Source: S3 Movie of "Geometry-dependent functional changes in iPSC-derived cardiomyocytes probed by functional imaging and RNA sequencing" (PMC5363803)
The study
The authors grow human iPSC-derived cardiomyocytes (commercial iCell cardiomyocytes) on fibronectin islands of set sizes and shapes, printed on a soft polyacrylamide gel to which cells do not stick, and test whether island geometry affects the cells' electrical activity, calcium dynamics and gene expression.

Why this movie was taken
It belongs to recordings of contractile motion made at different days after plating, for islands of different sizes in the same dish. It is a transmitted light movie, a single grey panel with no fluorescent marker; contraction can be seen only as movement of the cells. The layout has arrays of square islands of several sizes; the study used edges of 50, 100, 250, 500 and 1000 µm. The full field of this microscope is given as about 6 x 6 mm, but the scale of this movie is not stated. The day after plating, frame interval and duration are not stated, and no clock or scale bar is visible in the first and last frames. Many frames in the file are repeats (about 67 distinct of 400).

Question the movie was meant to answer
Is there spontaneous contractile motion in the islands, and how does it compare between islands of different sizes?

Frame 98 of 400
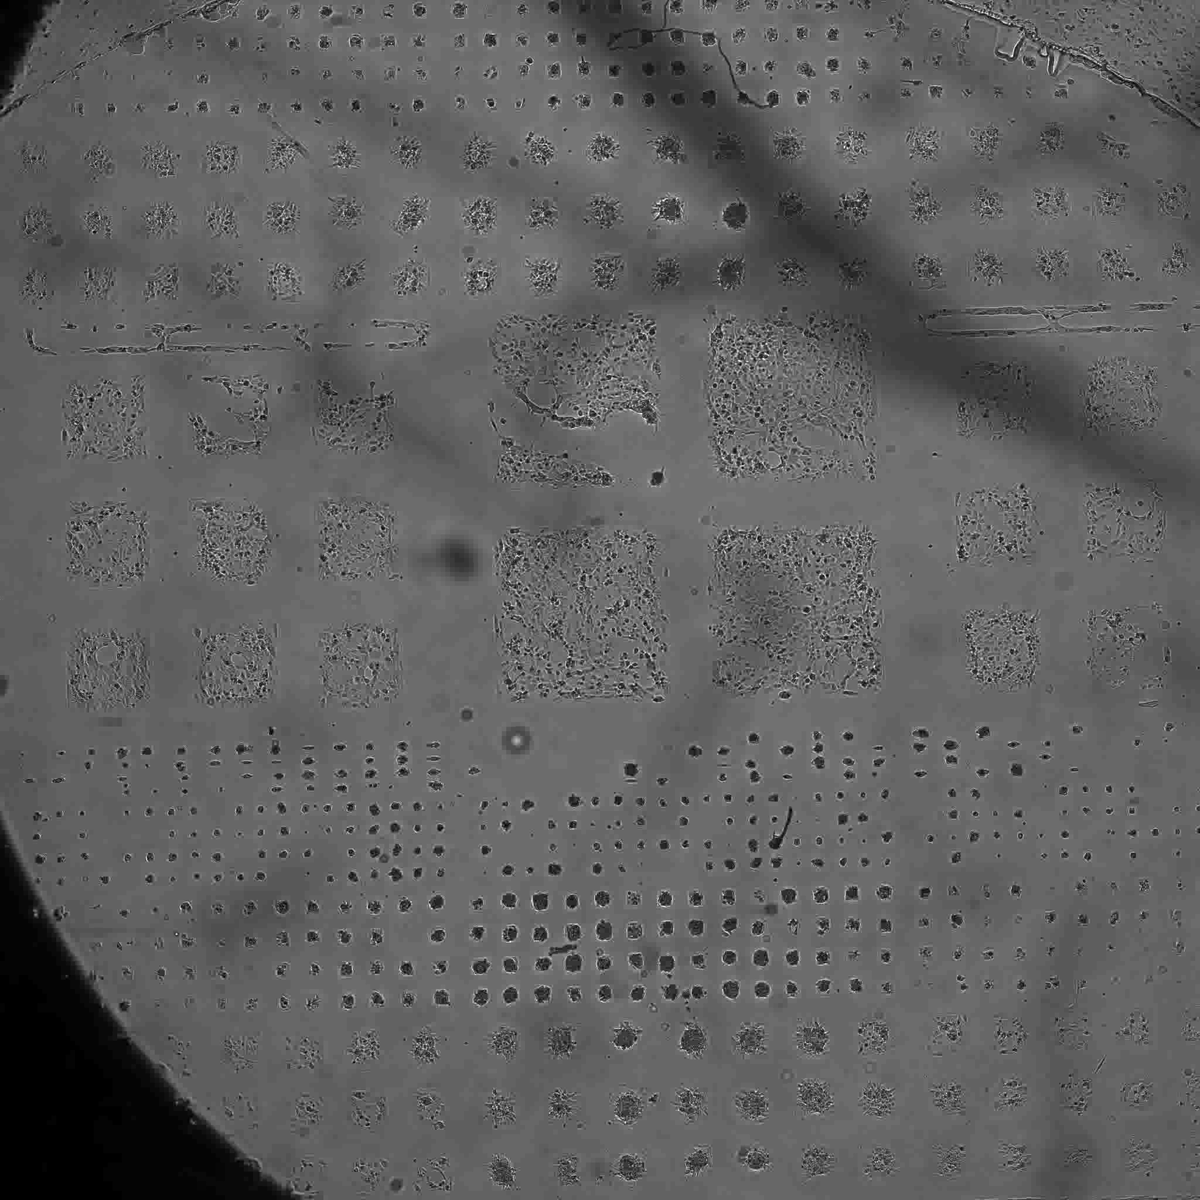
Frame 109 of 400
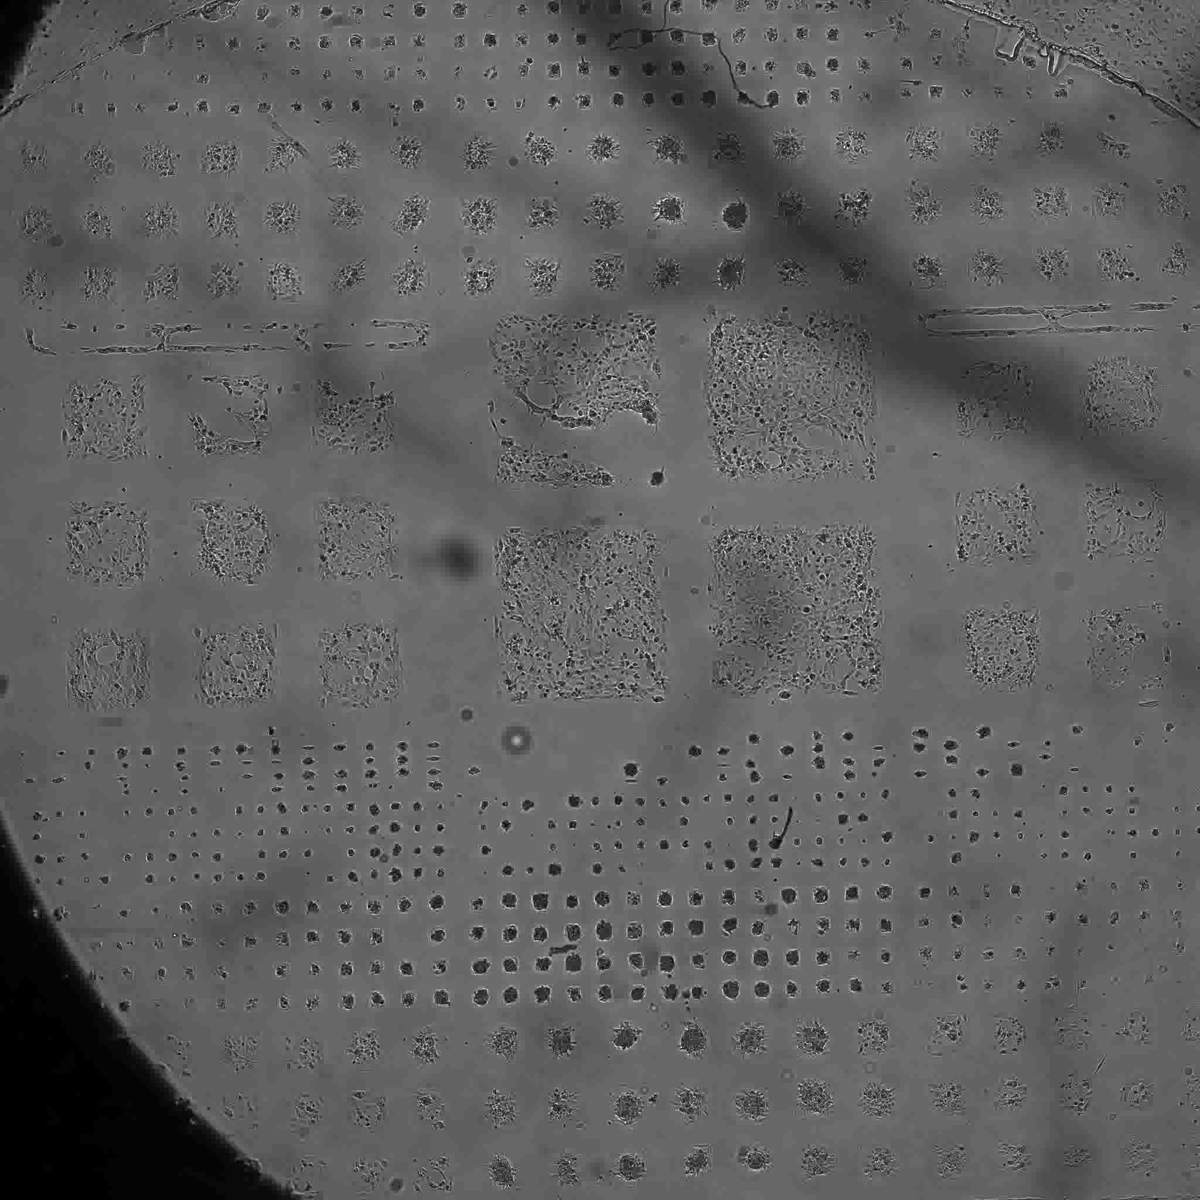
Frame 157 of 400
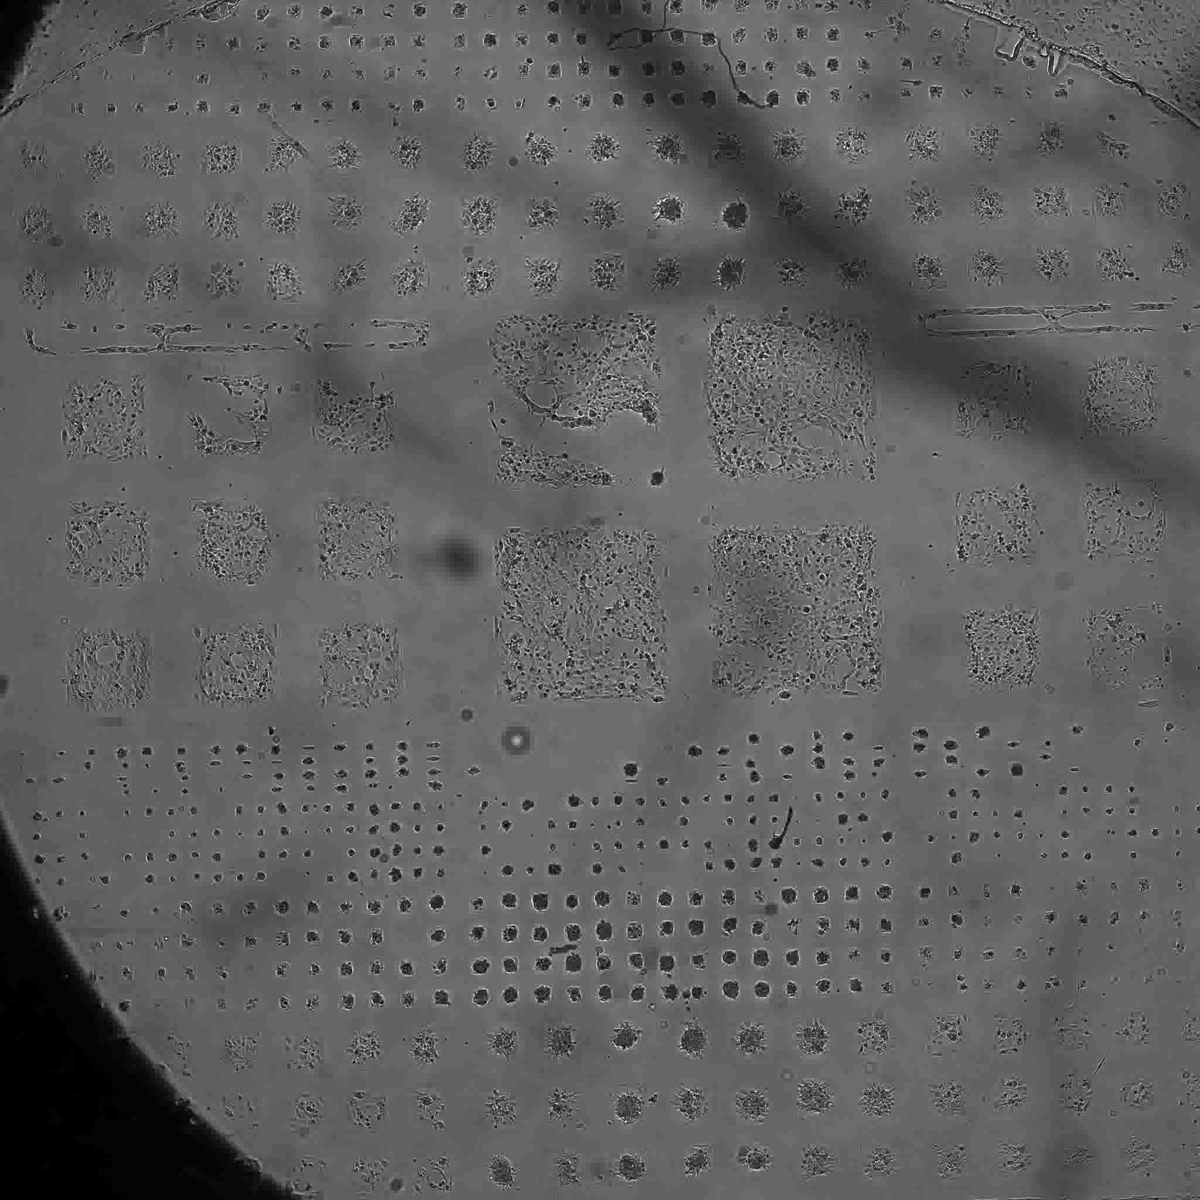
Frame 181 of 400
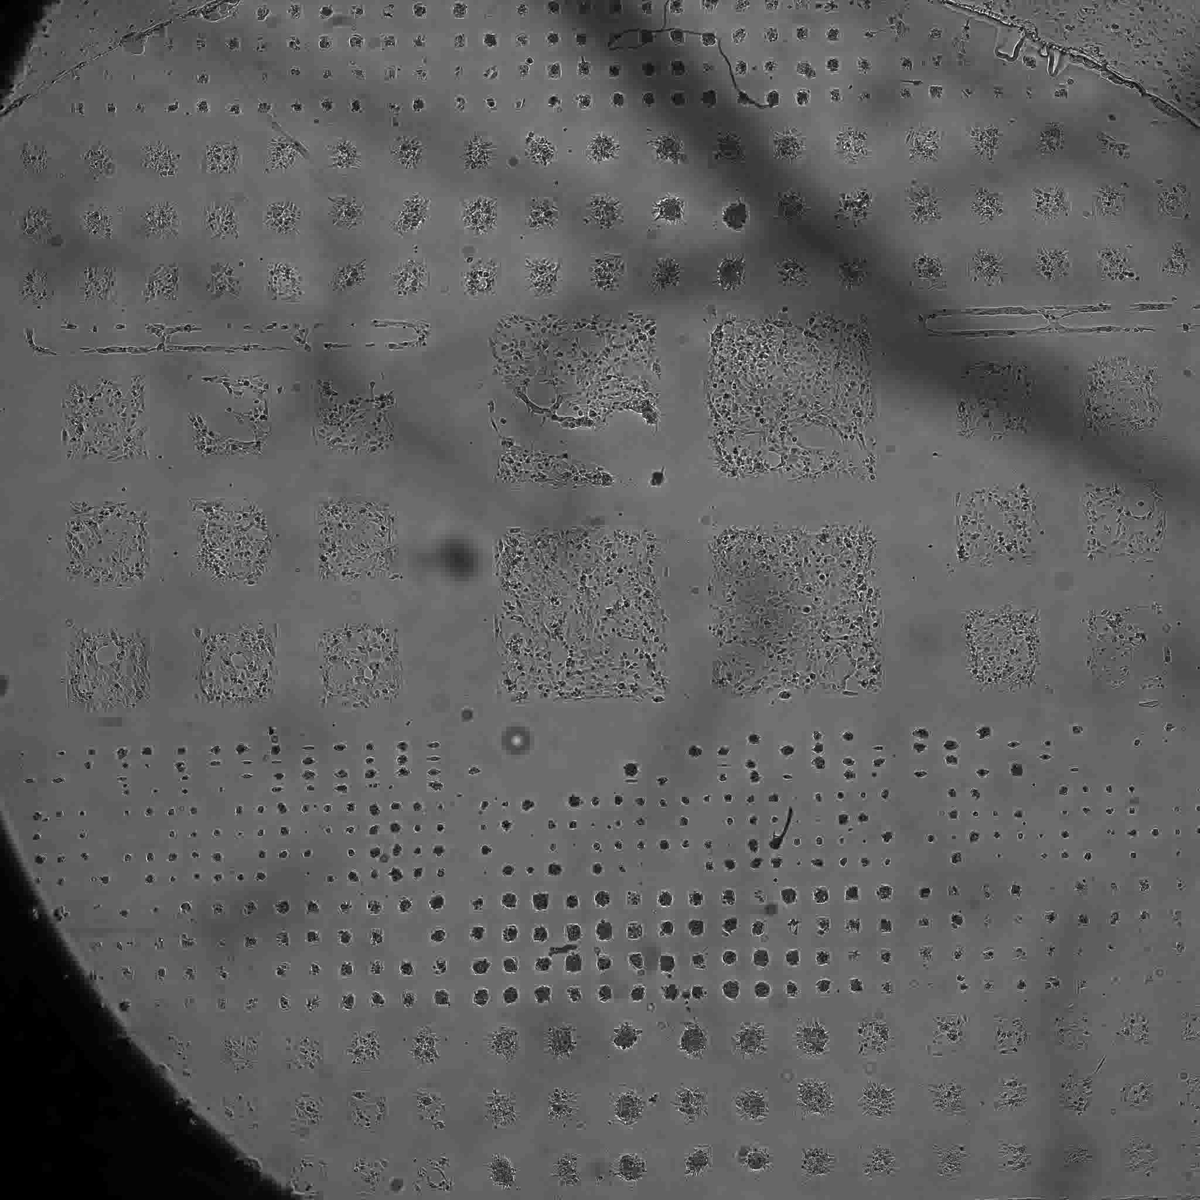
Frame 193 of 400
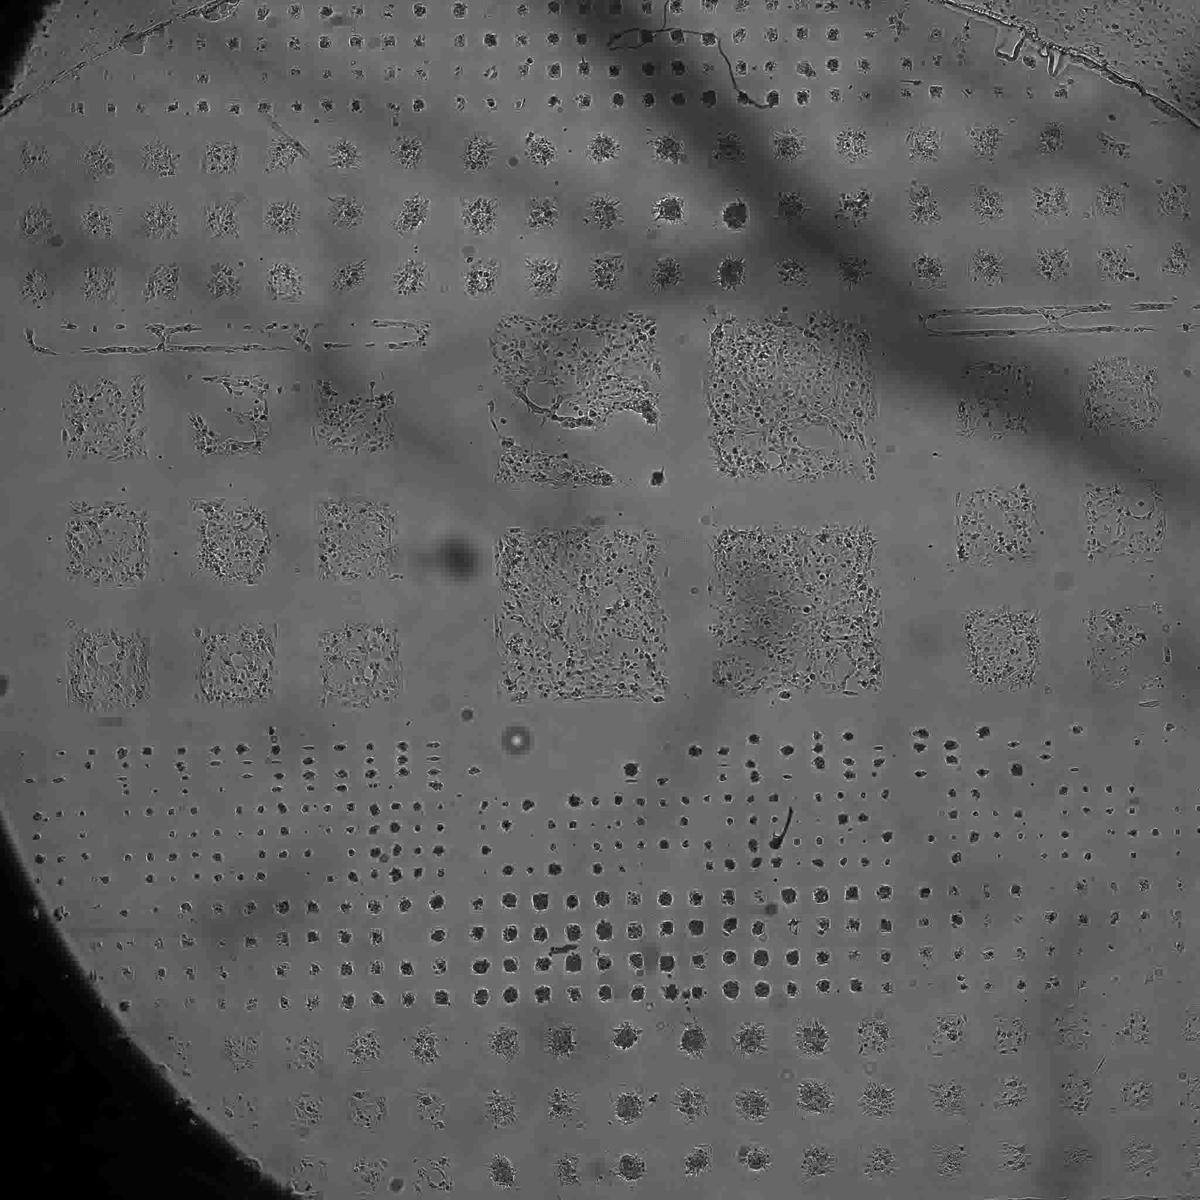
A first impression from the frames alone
One large sheet repeatedly shortens as its neighbour relaxes. The noted onsets appear to pair as about 71 and 95, then 174 and about 185 to 190, about 270 to 275 and 288, and 370 and about 384. The second sheet thus follows the first by roughly 14 to 24 frames each time, near the moment the first releases. The notes read this as independent clocks with similar periods (about 100 and 96 frames), and slow drift between such clocks would also shrink the lag in this way. Weak mechanical coupling through the gel, with release of strain acting as a timing cue, remains possible because four cycles cannot separate the two. Assigning every onset to the same pair is partly inferred.

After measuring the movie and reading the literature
Two neighbouring heart-cell sheets probably keep separate time
Two neighbouring sheets of beating heart cells seemed to take turns, but over four beats the delay shrank from 24 to 13 frames and no pull reached the neighbour, so two separate clocks with nearly equal periods explain it best.

First, what cannot be tested: nothing here stops one sheet or cuts the gel, and four beats cover only about a tenth of a cycle of drift. The conclusion is a judgement of likelihood about one pair.

The islands are patches of spontaneously beating cardiomyocytes on a gel where the space between is free of cells. The first reader noticed that the lower right 1000 µm sheet contracts about when the upper right sheet lets go, and asked whether released strain could be the cue.

The sequence is real. After correcting for an image shift and a keyframe every 12 frames, the upper sheet rises at frames 72, 175, 273 and 372 and the lower at 96, 193, 289 and 385. In 4 of 4 beats the lower sheet starts within 8.5 frames of the upper sheet's release.

The lag nevertheless falls in 3 of 3 steps, from 24 to 13 frames, as two clocks of about 99.6 and 96.1 frames must do. A release trigger would also pass on the upper sheet's one long interval, about 102 frames; the lower sheet kept 96. That is one informative interval of three, as the others differ by less than timing error.

Nor is a carrier visible. In 3 of 3 upper beats tested, the upper sheet's lower edge moved 0.11 to 0.16 px, while the facing edge of the neighbour moved no more than in quiet intervals. The gel is typically 40 µm thick on glass and the gap about 225 µm, so I infer that strain fades before it arrives.

Other islands give the chance level. The other five pairings of 1000 µm sheets range widely in phase. Three of 228 ordered pairs of large islands match this closely, against about 1.8 expected; the other two are far apart. Among 250 µm islands, neighbours are no more locked than distant islands in this movie, nor detectably in the voltage and calcium movies.

Some measurements go the other way. This is the only 1000 µm pairing with a narrow phase range. Its drift slows, and the last three beats alone fit a constant offset within error. For this named pair, chance gives such matching about 7% of the time. Keyframes flatter the lower sheet's regularity. I therefore leave about 7% for a weak pull.

The paper says its 250 µm islands beat asynchronously and plots 1000 µm islands of unequal period. Bridged regions fire together, unlike this pair. Synchrony across gel is known for single cells about 100 µm apart. Most likely this is the paper's ordinary asynchrony, seen at a lucky phase.

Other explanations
1. Release in TR triggers BR each beat: about 3%. For: 4 of 4 within 8.5 frames. Against: the 102-frame interval is not copied (1 of 1 large perturbation); in beat 4 BR starts at about 383.5, before TR half-release at 384.7, though within codec error and TR release may have begun earlier.
2. Weak phase pull through the gel: about 7%. For: decelerating drift and the flat last three beats. Against: no motion above null at BR in 3 of 3 TR beats; gel typically 40 µm thick on glass, so the gap is 5 to 6 thicknesses and strain should fade (inference); no neighbour excess among 250 µm islands. A pull under about 2 frames per beat is below resolution. Diffusible cues are untested.
3. Bridging cells: below 1%. The paper's bridged regions fire together (S11), unlike a 13 to 24 frame lag; no bridge seen.
4. Codec artefact: below 1% for the beats; it limits BR timing to about 2 frames.

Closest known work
PMC5363803 (source, opened): isolated islands beat asynchronously at differing rates. Same phenomenon; it gives no pairwise phase analysis. Left as new: only the timing of this one pair.
PMC5797104 (opened in part): describes Nitsan et al., cardiac cells about 100 µm apart on elastic gel synchronising without contact, with entrainment taking minutes. Same proposed route; differs in single cells, shorter distance and demonstrated locking.
PMC7058634 (opened in part): review of the same work, with phase slips near the locking threshold. The slowing drift here resembles that only loosely and four beats cannot test it.
PMC517946 (abstract only, not opened): isolated myocytes beat independently until in contact. The primary Nitsan paper was not found.

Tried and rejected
Raw frame differences: dominated by keyframes. First principal component: spoiled by a rigid shift of about 0.1 px at frames 169 to 193; replaced by corrected template projection. First S1/S2 locking test used beat peaks and included an empty grid position: neighbours 0.213 v 0.167 in S2, a small excess; repeated with upstrokes and without that position, 0.200 v 0.179, P 0.18. Release trigger, tested by interval copying: rejected on one large interval only. One 500 µm island (500_24) double-counted a beat and appears in the 228-pair scan but not among the three matches. Stopping one sheet or cutting the gel cannot be done here; a full phase cycle would need about 27 beats at 3.5 frames per beat.

